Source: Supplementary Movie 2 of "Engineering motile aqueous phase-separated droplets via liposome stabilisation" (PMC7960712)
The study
The authors make cell-free, all-aqueous emulsions in which dextran-rich droplets sit in a PEG-rich phase, with PEGylated liposomes as stabiliser, and test how the droplets respond to changes in the surrounding polymer concentration. There are no living cells.

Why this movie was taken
It is one of three recordings of the basic water-addition experiment. A 100 µl emulsion (0.10 mg/mL liposomes, mainly the charged lipid DOPG with 1.5 mol% PEGylated lipid) was left in a small chamber for 1 h, then 50 µl water was added to one side to create a polymer gradient. Single panel, rhodamine fluorescence shown in grey: the label is a rhodamine lipid in the liposomes, so brightness reports where liposomes are, not the droplet interior. The printed clock runs from 00:00 to 05:03 (read as min:s, about 3 s per frame); whether zero is the moment of water addition is not stated. Scale bar 100 µm.

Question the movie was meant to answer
What happens, if anything, to the droplets and to their liposome coating over time after water is added to one side?

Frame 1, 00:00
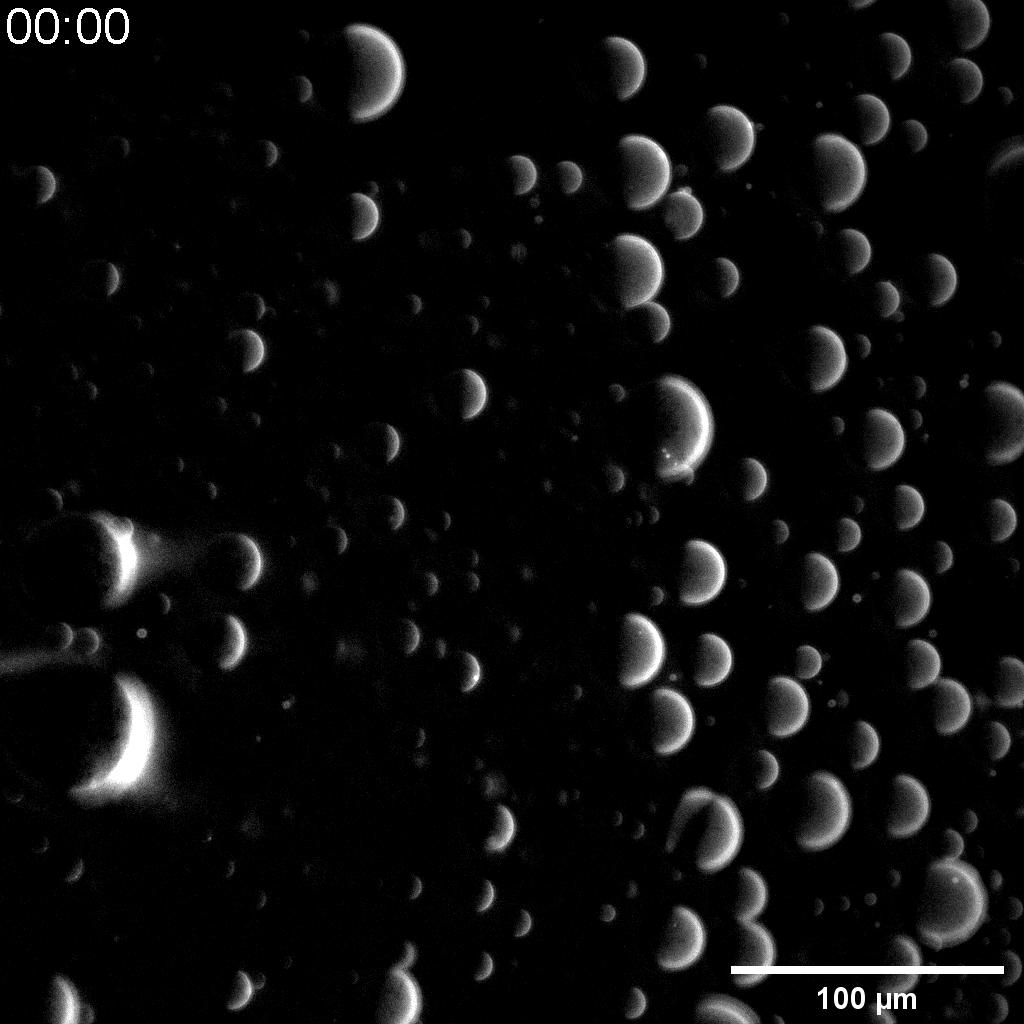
The system is a cell-free mimic of cell-sized compartments: dextran-rich droplets in a PEG-rich phase, both mostly water, so the tension between them is very low. PEGylated liposomes collect at this boundary and hinder merging, as particles do in a Pickering emulsion. An undisturbed droplet should be coated all round. Adding water to one side dilutes the polymers unevenly, so interfacial tension should be lower on the dilute side. The test is whether that imbalance moves the coat, strips it or drives the droplets.

The coats are already polarised at clock zero. On nearly every droplet the rhodamine-labelled liposomes form a cap on the same side, leaving the opposite face dark. This shared orientation points to a field-wide cue, probably a gradient that has already arrived. A likely cause is Marangoni flow, which would sweep liposomes along the surface toward higher tension; by that reasoning the bare faces point toward the water, though bulk flow could also contribute.

Polarisation is uneven. Droplets farther toward the bare-face side carry narrower crescents, and two large ones there have dense, bright caps with haze beyond them, suggesting liposomes are crowding and perhaps detaching. Others keep broad caps, and one near the scale bar is still almost fully coated. One frame cannot show whether the droplets are moving.

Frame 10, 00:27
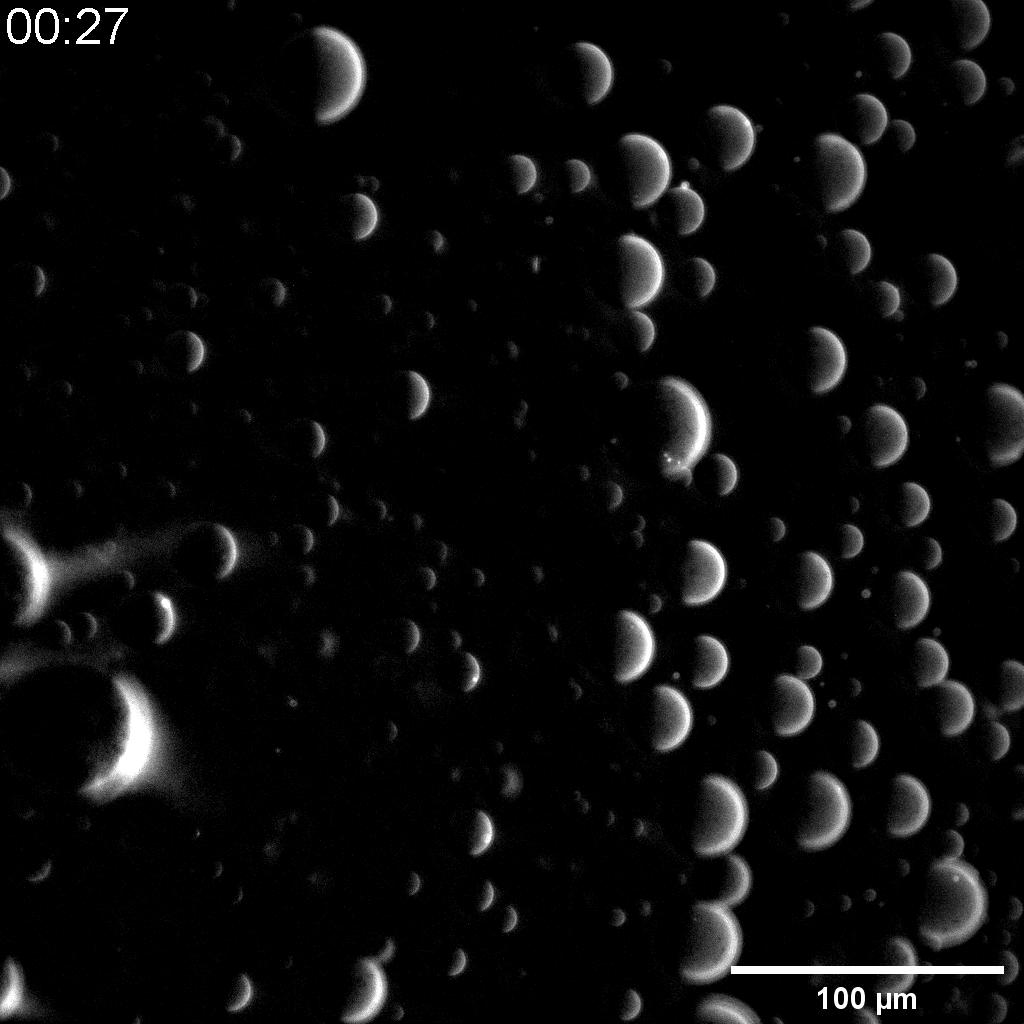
The droplets are migrating with their bare faces leading, presumably toward the water. Those near the bare-face side cover roughly 15–30 µm in 27 s, about 0.5–1.2 µm/s, while many farther back barely move. Speeds differ even between neighbours, and two bright specks drift slightly the other way, so uniform bulk flow is a poor explanation. Marangoni propulsion fits better: surface flow toward the rear pushes a droplet forward.

One speck meets a droplet, and a bright spot then appears on that droplet's cap, consistent with capture and rearward sweeping. Behind the faster large droplet, liposomes stretch into a lengthening trail, strengthening the case for shedding. The other large droplet hardly moves, perhaps pinned to the chamber, yet its haze also extends rearward.

Coalescence occurs too: near the scale bar, a capped droplet and the one behind it become a single larger droplet between 00:12 and 00:18, probably because the follower's exposed face lacks protection. A neighbour whose coat carried an extra inner arc at clock zero was probably completing a merger; by 00:06 it carries one ordinary cap. The broadly coated droplet beside the scale bar stays broadly coated and still.

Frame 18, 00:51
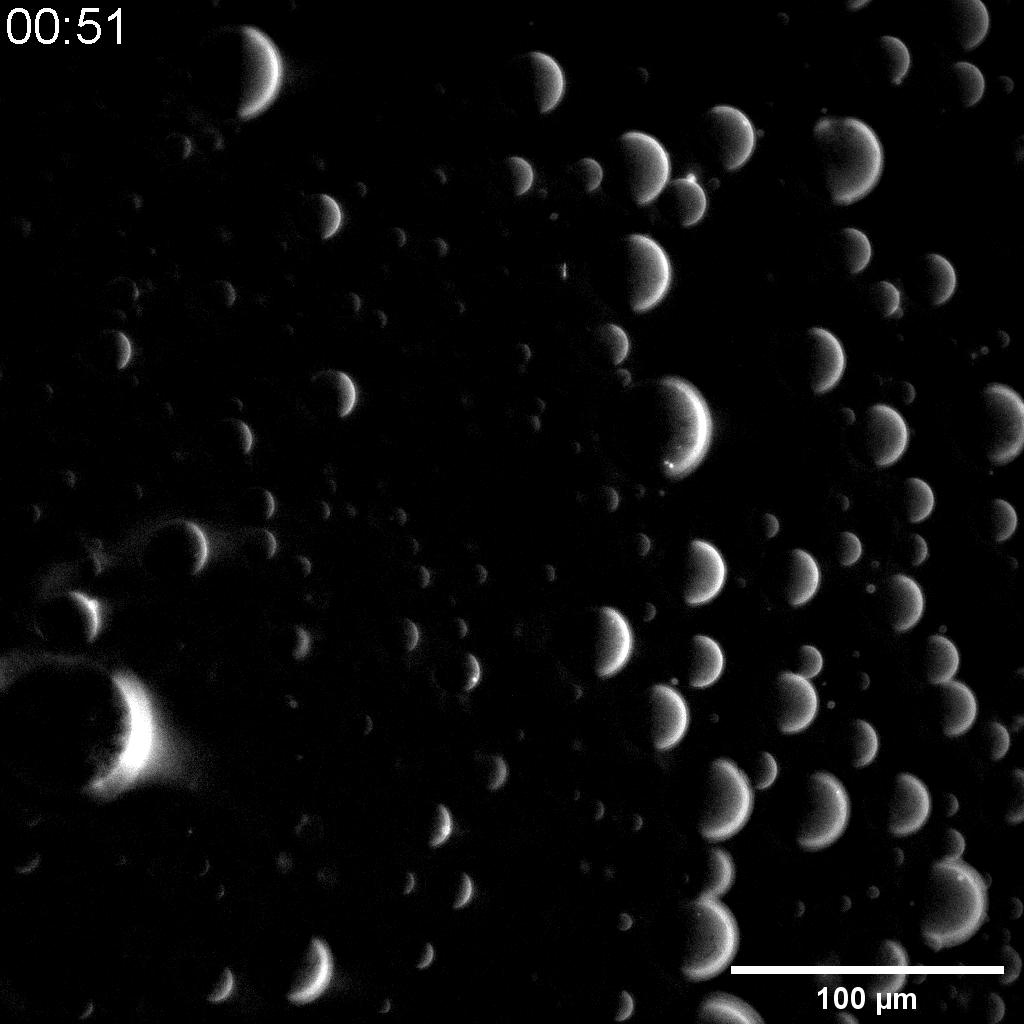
The droplets keep migrating with their bare faces leading and their liposome caps behind, so the gradient still supplies a direction. The quickest on that side cover about 26–31 µm in 24 s (1.1–1.3 µm/s), yet some neighbours manage half that and most droplets farther back hardly move. Marangoni speed should rise with droplet radius and local gradient, but drag or contact with the chamber probably adds scatter: the big droplet with the dense cap stays put.

Unequal motion promotes coalescence. A small follower disappears into the large mid-field droplet between 00:36 and 00:39, and another merges into the droplet ahead by 00:48, each follower having approached bare face first. By 00:51 another cluster has merged, and its coat wraps unusually far round, probably before surface flow re-gathers the liposomes.

The faster large droplet has left the field, but its liposome trail persists and fades, supporting shedding into the PEG phase rather than mere blur around the cap.

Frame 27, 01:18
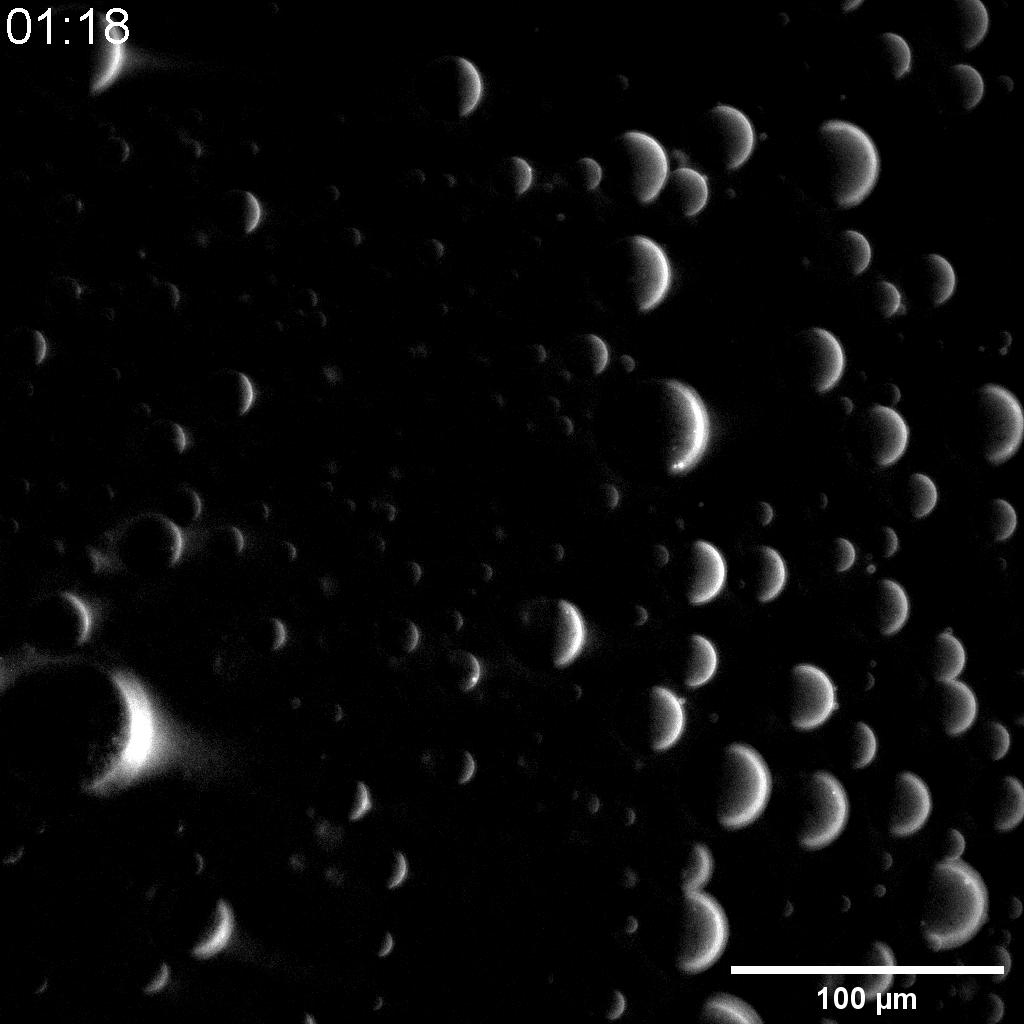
The gradient is now probably driving droplets harder and deeper into the emulsion. The large droplet nearing the far upper edge covers about 55 µm in 27 s (2 µm/s), well above the earlier maximum, while smaller droplets near it manage 1–1.4 µm/s. A sizeable mid-field droplet quickens from about 0.45 to 0.8 µm/s as its cap narrows, suggesting a steepening local gradient and stronger surface flow. Many droplets behind it remain nearly still.

Liposome shedding spreads: two moving droplets now trail faint tails. The stalled large droplet's plume also lengthens, so shedding does not require migration; surface flow toward the rear, perhaps with lipid crowding there, could suffice.

Two more small droplets merge into larger neighbours, by 00:54 and 00:57, whereas other apparently touching pairs persist, perhaps protected by intact coat or overlapping at different depths. The droplet newly merged at 00:51 carries an ordinary cap by 00:54, supporting the idea that surface flow re-gathers its liposomes.

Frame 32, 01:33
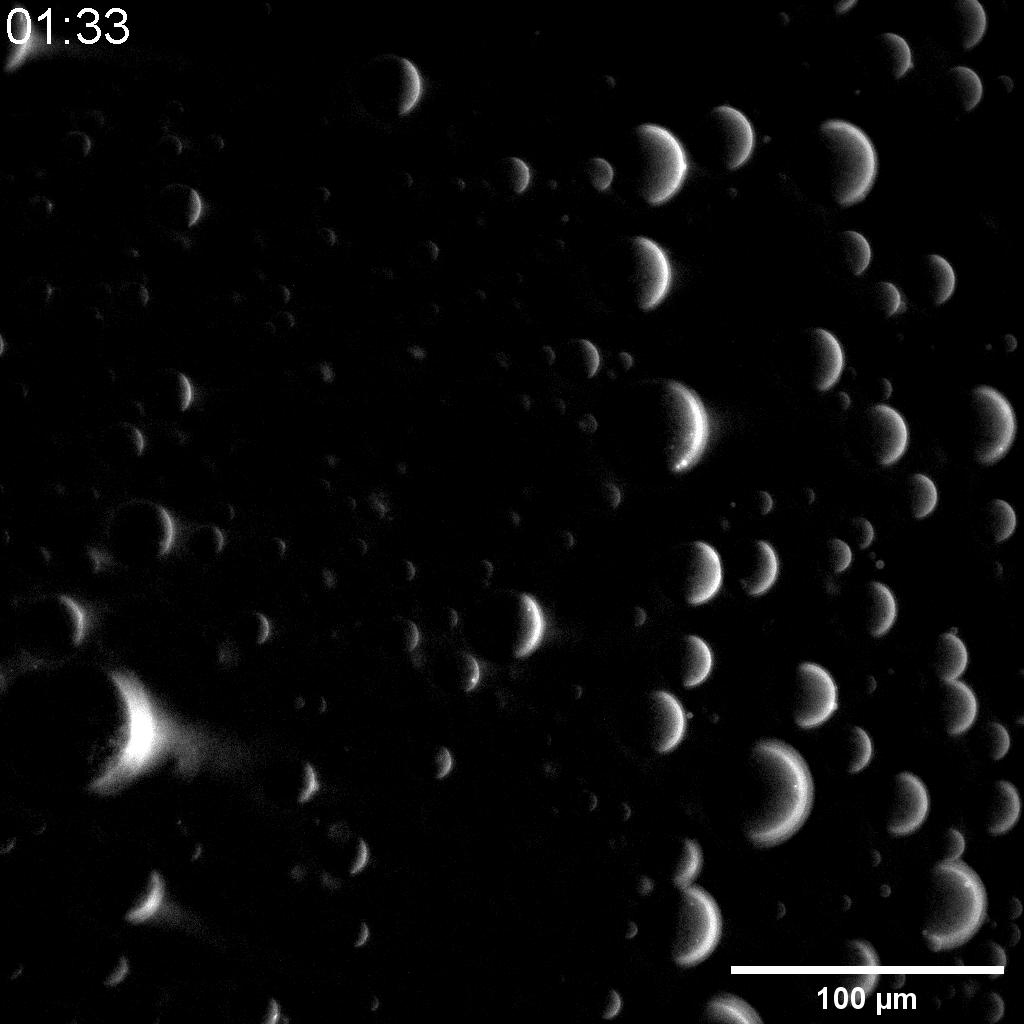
The gradient keeps driving the leading droplets at 1.4–2.1 µm/s, and the acceleration spreads inward: the mid-field droplet that had reached 0.8 µm/s now makes about 1 µm/s, while most of the denser group behind still barely moves. This fits a polymer gradient steepening progressively through the emulsion.

Two front-to-back pairs coalesce. Near the top, a small follower disappears into the droplet ahead by 01:21. Between 01:30 and 01:33 two large neighbours become one, about as big as their pooled volumes predict. The new coat gathers on the rear within about 3 s. Side-by-side pairs, whose coated flanks meet, persist, so a follower's bare front against a leader's cap is probably the weak contact.

The stalled largest droplet sheds a longer, lobed plume without advancing. If it is pinned, its surface flow would act as a pump, pushing liposomes backward instead of the droplet forward. The big mid-field droplet also stays put with haze behind its cap, so size alone does not set speed.

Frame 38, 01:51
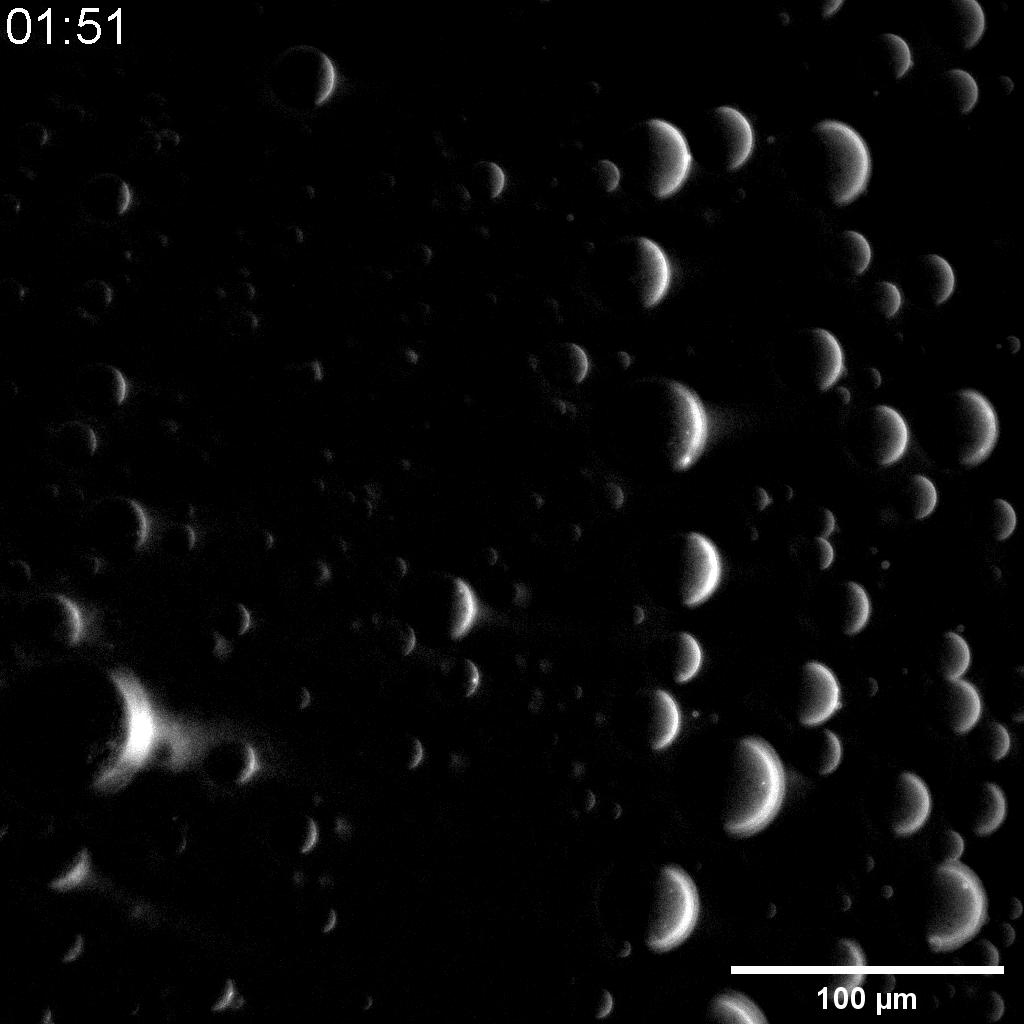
The gradient is now mobilising part of the denser, formerly still group. The large droplet there advances about 10 µm in 18 s (roughly 0.6 µm/s), bare face first, and two smaller neighbours match it. The mid-field droplet quickens again, to about 1.4 µm/s, while the leading ones hold near 1.7. Other droplets in the dense group still barely move, so local drag or chamber contact probably matters as well as gradient arrival.

Shedding accompanies this onset: faint liposome haze appears behind the newly moving large droplet, and the stationary big mid-field droplet's tail lengthens. That fits strengthening rearward surface flow, whether or not the droplet is free to move.

Two pairs coalesce. One, by 01:42, is front-to-back. The other, by 01:39, touched flank to flank, so my suggestion that side-by-side contacts are protected was too strong, although another such pair persists. Both products show a single rear cap when first seen merged, so the coat is re-gathered within about 3 s.

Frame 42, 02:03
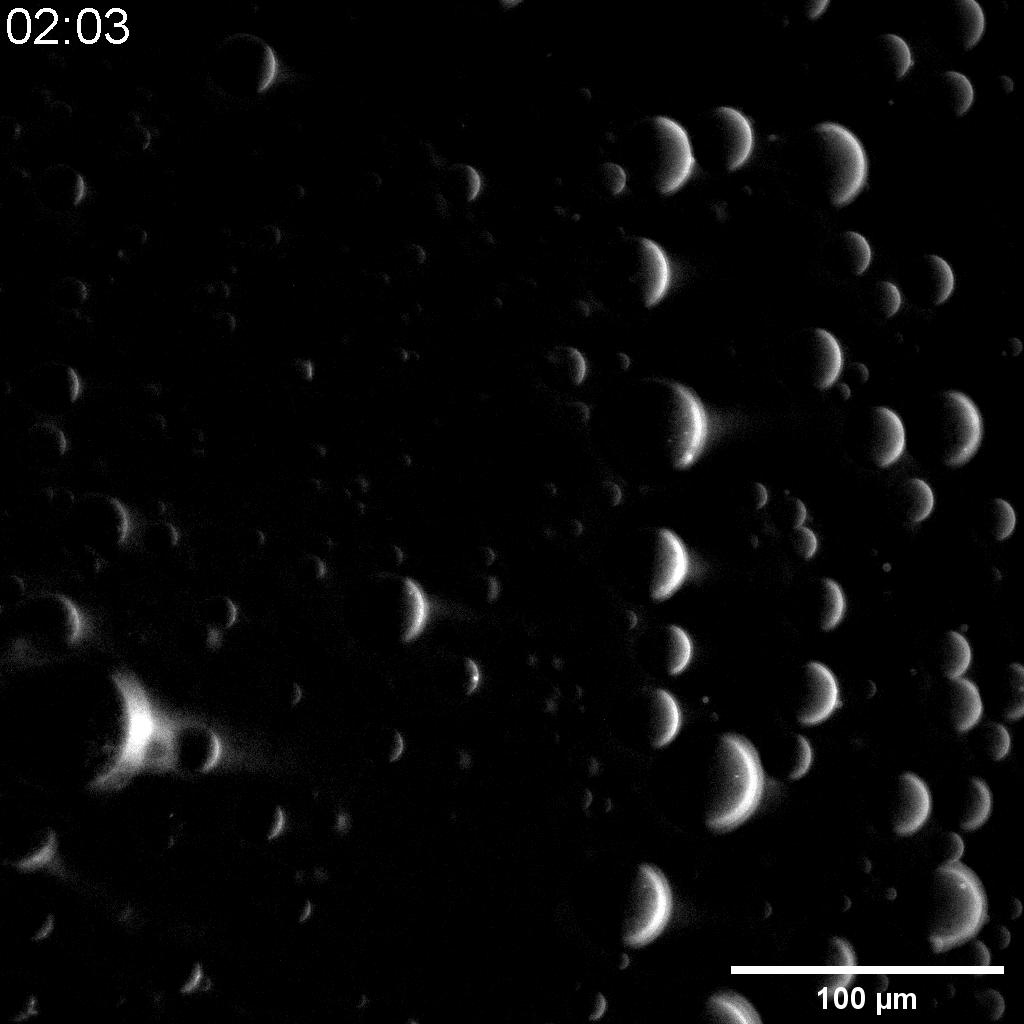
The gradient now mobilises more of the dense group. Its large mover makes about 0.7 µm/s, and two more sizeable droplets set off bare face first at roughly 0.8–1.0 µm/s. The mid-field droplet holds near 1.5 and the leading ones 1.4–1.8. Some neighbours remain fixed, two of them with haze behind their caps, so their surfaces are probably still driven while chamber contact resists travel.

Liposome shedding again accompanies acceleration: one of the newly fast droplets gains a clear tail as its cap narrows, consistent with stronger surface flow compressing the coat until liposomes escape.

Unequal speeds keep bringing droplets together. A small droplet beside the mid-field droplet's front is lost from view by 01:54, probably absorbed as the faster one overtakes it. A follower closes on the large mover's cap and another advances through the stalled droplet's plume, yet neither has merged. Front-to-back approach therefore does not guarantee immediate coalescence; a liposome-rich gap may delay film rupture.

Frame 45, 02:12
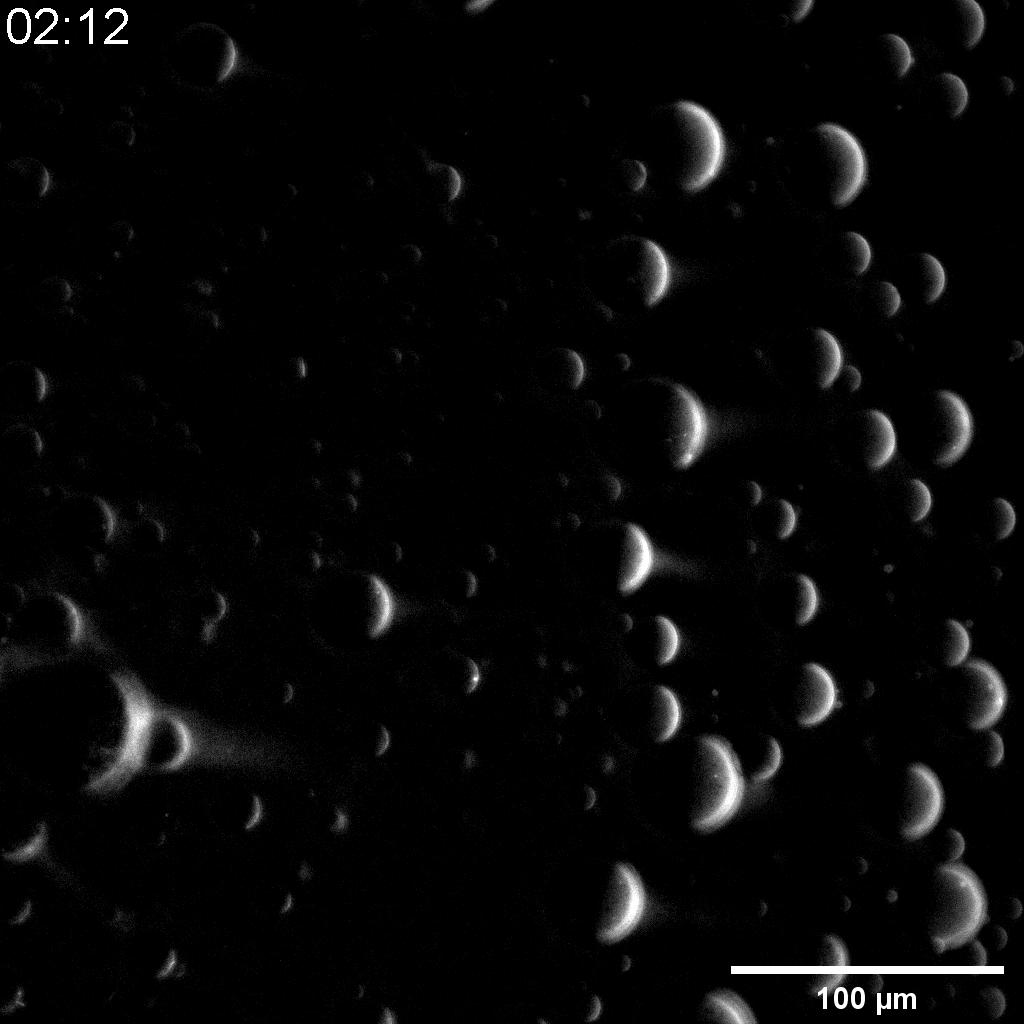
The gradient is now driving coalescence as strongly as migration: four pairs merge in 9 s, the densest burst so far. In three, a follower's bare front meets the cap ahead (two by 02:06, one by 02:09). The fourth, two small droplets gone by 02:09, touched mainly flank to flank. Each product shows a rear cap when first seen merged.

Two followers behind shedding droplets still resist. One closes at about 1.2 µm/s on the stalled droplet and now presses into its dense cap, and the other reaches the large mover's haze, yet both keep distinct outlines. The leaders that merged had no obvious plume, which supports a liposome-rich gap delaying film drainage or rupture, though differences in depth could also keep the pairs apart.

The two recent starters in the dense group quicken to about 1.1–1.3 µm/s, the upper one with a longer tail, and a smaller droplet behind them makes about 1 µm/s. Several large neighbours remain still, so local resistance still matters.

